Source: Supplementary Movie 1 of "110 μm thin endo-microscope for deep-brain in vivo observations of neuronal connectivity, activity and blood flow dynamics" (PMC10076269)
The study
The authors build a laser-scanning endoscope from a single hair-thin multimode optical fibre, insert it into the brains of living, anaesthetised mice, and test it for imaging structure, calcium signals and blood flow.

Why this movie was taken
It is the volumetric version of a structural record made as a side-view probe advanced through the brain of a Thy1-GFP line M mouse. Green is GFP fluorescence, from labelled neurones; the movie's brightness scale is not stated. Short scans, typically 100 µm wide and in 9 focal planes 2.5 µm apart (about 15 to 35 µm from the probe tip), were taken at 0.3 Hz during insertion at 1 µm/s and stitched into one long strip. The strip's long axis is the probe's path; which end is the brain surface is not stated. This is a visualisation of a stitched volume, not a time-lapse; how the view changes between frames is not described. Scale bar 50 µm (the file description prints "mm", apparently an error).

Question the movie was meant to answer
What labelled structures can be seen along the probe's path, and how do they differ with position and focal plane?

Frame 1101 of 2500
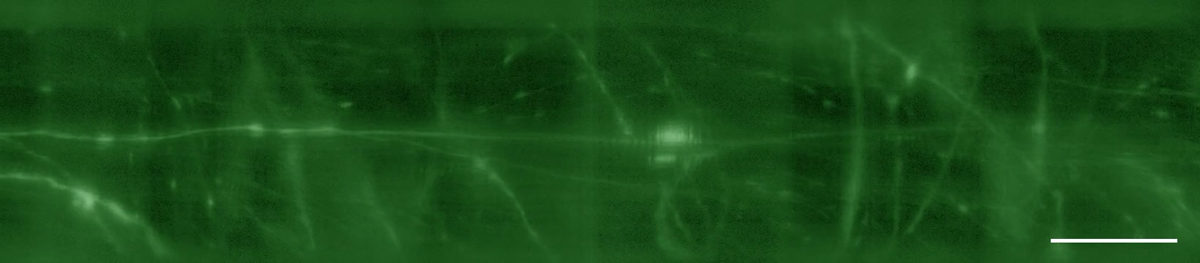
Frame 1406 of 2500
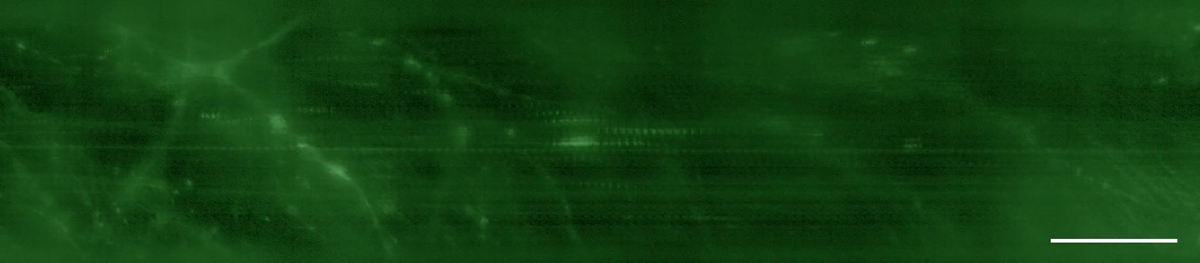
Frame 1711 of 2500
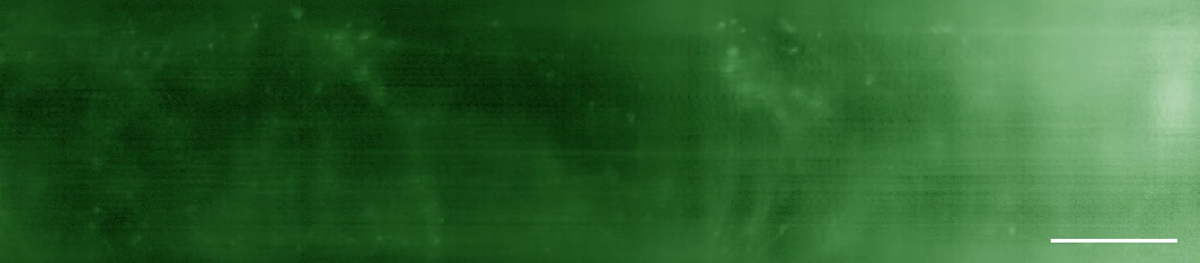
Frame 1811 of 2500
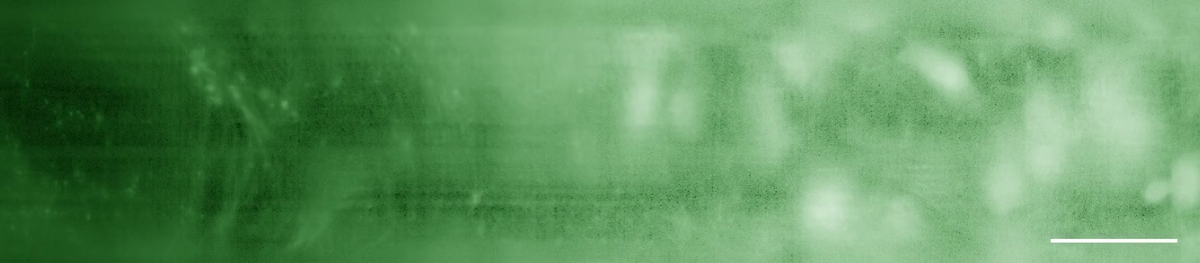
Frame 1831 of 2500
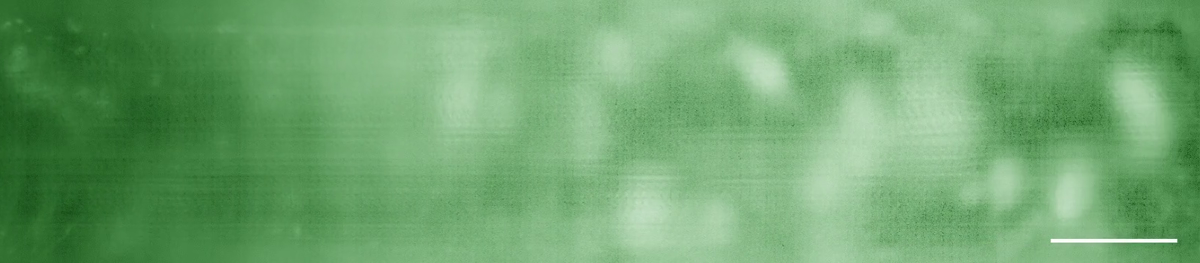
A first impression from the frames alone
One-sided repeats may reveal which way the probe travelled, and so which end of the strip is the brain surface. The frames show a row of evenly spaced repeats running mainly from the bright spot toward the packed soma zone. The streak from the earlier compact spots points the same way. A fragment stuck to the probe would be stitched repeatedly in the direction of travel. By my rough estimate the repeats are 3 to 4 µm apart, close to the 3.3 µm advance per scan implied by 1 µm/s and 0.3 Hz. If so, the probe moved from the small soma cluster toward the packed soma zone. The cluster would then be the shallower territory, perhaps deep cortex, and the packed zone a deep labelled region such as amygdala. This could settle an orientation the notes left open. It rests on only two clear streaks, and recoil of released tissue could reverse the reading.

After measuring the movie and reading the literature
Repeated spots are stitching artefacts, not a compass
Rows of evenly spaced dots beside two bright spots in this stitched brain scan look like image artefacts, but three rows lie to one side and three to the other, so they cannot show which way the probe moved, which the paper's own depth scale already states.

The decisive test, following each dot through the raw scans, cannot be run on this movie; what causes the dots is therefore inferred.

As a side-view fibre probe passes through the brain of a Thy1-GFP mouse, narrow scans are stitched into one strip. Beside a bright spot in the sparse middle stretch, the first reader saw a row of evenly spaced repeats and proposed that a fragment stuck to the probe had been stitched again at each step, so that the tail would show the direction of travel.

The repeats are there. Fifteen dots run toward the packed soma zone, at the same place in the six frames measured, and they fade in other focal planes.

The inference fails on three counts. Direction: there are two spots with such trains and they disagree. At the first, comb power is 4.5 to 10.5 times stronger on the right; at the second, at least 10 times stronger on the left, and this survives narrowing the range and dropping the most distant train. Of six well-fitted trains, three lie right and three left. Spacing: the strip has a fixed stitching pitch of 8.80 px, 3.49 µm, but 6 of 6 trains have 6.9-7.9 px, while the same fit recovers 8.8 px for a lattice train beside the first spot. Material fixed to the probe should repeat at the full pitch. Third, the earlier streak offered as a match has no detectable repeats.

A signal creeping across the window at 10-22% of tissue speed would give these spacings. It could be an optical ghost of the bright object or material partly dragged along. I lean only slightly to a ghost. A looser five-dot train near 10 px at the second spot does not suit drag, but unequal offsets of the secondary bands, 23 px up at one spot and 20-21 px down at the other, do not support a single fixed ghost either.

Orientation needed no such clue. Fig. 1e prints a depth axis on this strip with zero at the left, Fig. 1f,g are labelled cortex and amygdala border, and Fig. 1d overlays the track on histology. A later review (PMC10798506) describes a track from cortex to below amygdala. The reader's orientation is right, but this evidence does not establish it. Methods acknowledge tissue compression and assume uniform velocity; the trains were not mentioned in what I read. What remains is a caution: straight dot rows along the travel axis near these two bright spots should not be counted as boutons or spines.

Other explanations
1. Fragment stuck firmly to the probe (the first reader's). Predicts 8.80 px spacing and one direction. 6 of 6 fitted trains are shorter, and sides split 3 to 3. About 3%.
2. Partly dragged material. Fits the sub-step spacing and midline position. Left trains need a different starting point, and the loose 10 px train does not fit. About 43%, not excluded.
3. Optical ghost: speckled background around the fibre's focus (PMC10798506) lighting the bright object. Fits several trains per spot on both sides. The unequal band offsets are no support. Untested directly. About 50%.
4. Periodic biology such as boutons or spines. Straight trains along the travel axis, near bright spots, at close to the scan step, make this unlikely; about 4%.
5. Early streak: no repeats detected; an axial process or a smear, cannot tell.

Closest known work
PMC10076269 (source, opened): same strip with depth axis and histology; settles orientation, trains not mentioned in what I read.
PMC10798506 (nearest other paper, opened by passages): Fig. 3 caption describes a track from the top of cortex to below amygdala, adapted from the source; also describes the focus's speckled background and a simulation of tissue displacement. No repeat trains in the passages read.
PMC6249210 (opened by passages): earlier multimode-fibre endoscope, no stitched side-view strip found there.
PMC8116667, PMC7040435 (openings only, not opened): motion artefacts and mosaicking in fibre-bundle endomicroscopy.
Left as new: only the measured sub-step spacing and mixed sides of six trains at two spots, a technical note.

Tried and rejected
Rejected: side of tail as a direction (trains split 3 to 3, spots disagree); spacing equal to the stitching pitch (a check control); early streak as a third dot train.
Dropped on re-check: my suggestion of one fixed 23 px secondary-band offset. Measured, it is 23 px up at B and 20-21 px down at A.
Unresolved: train at A's right at about 10 px; B row 120; B row 57 at about 8.4 px. Elsewhere, detected trains were mostly at 8.6-9.1 px.
Side check: Fig. 1e's depth axis appears stretched about 1.3-fold against the movie's scale bar (rough readings); cause unknown, so the nominal 3.3 µm step was not used as the reference.

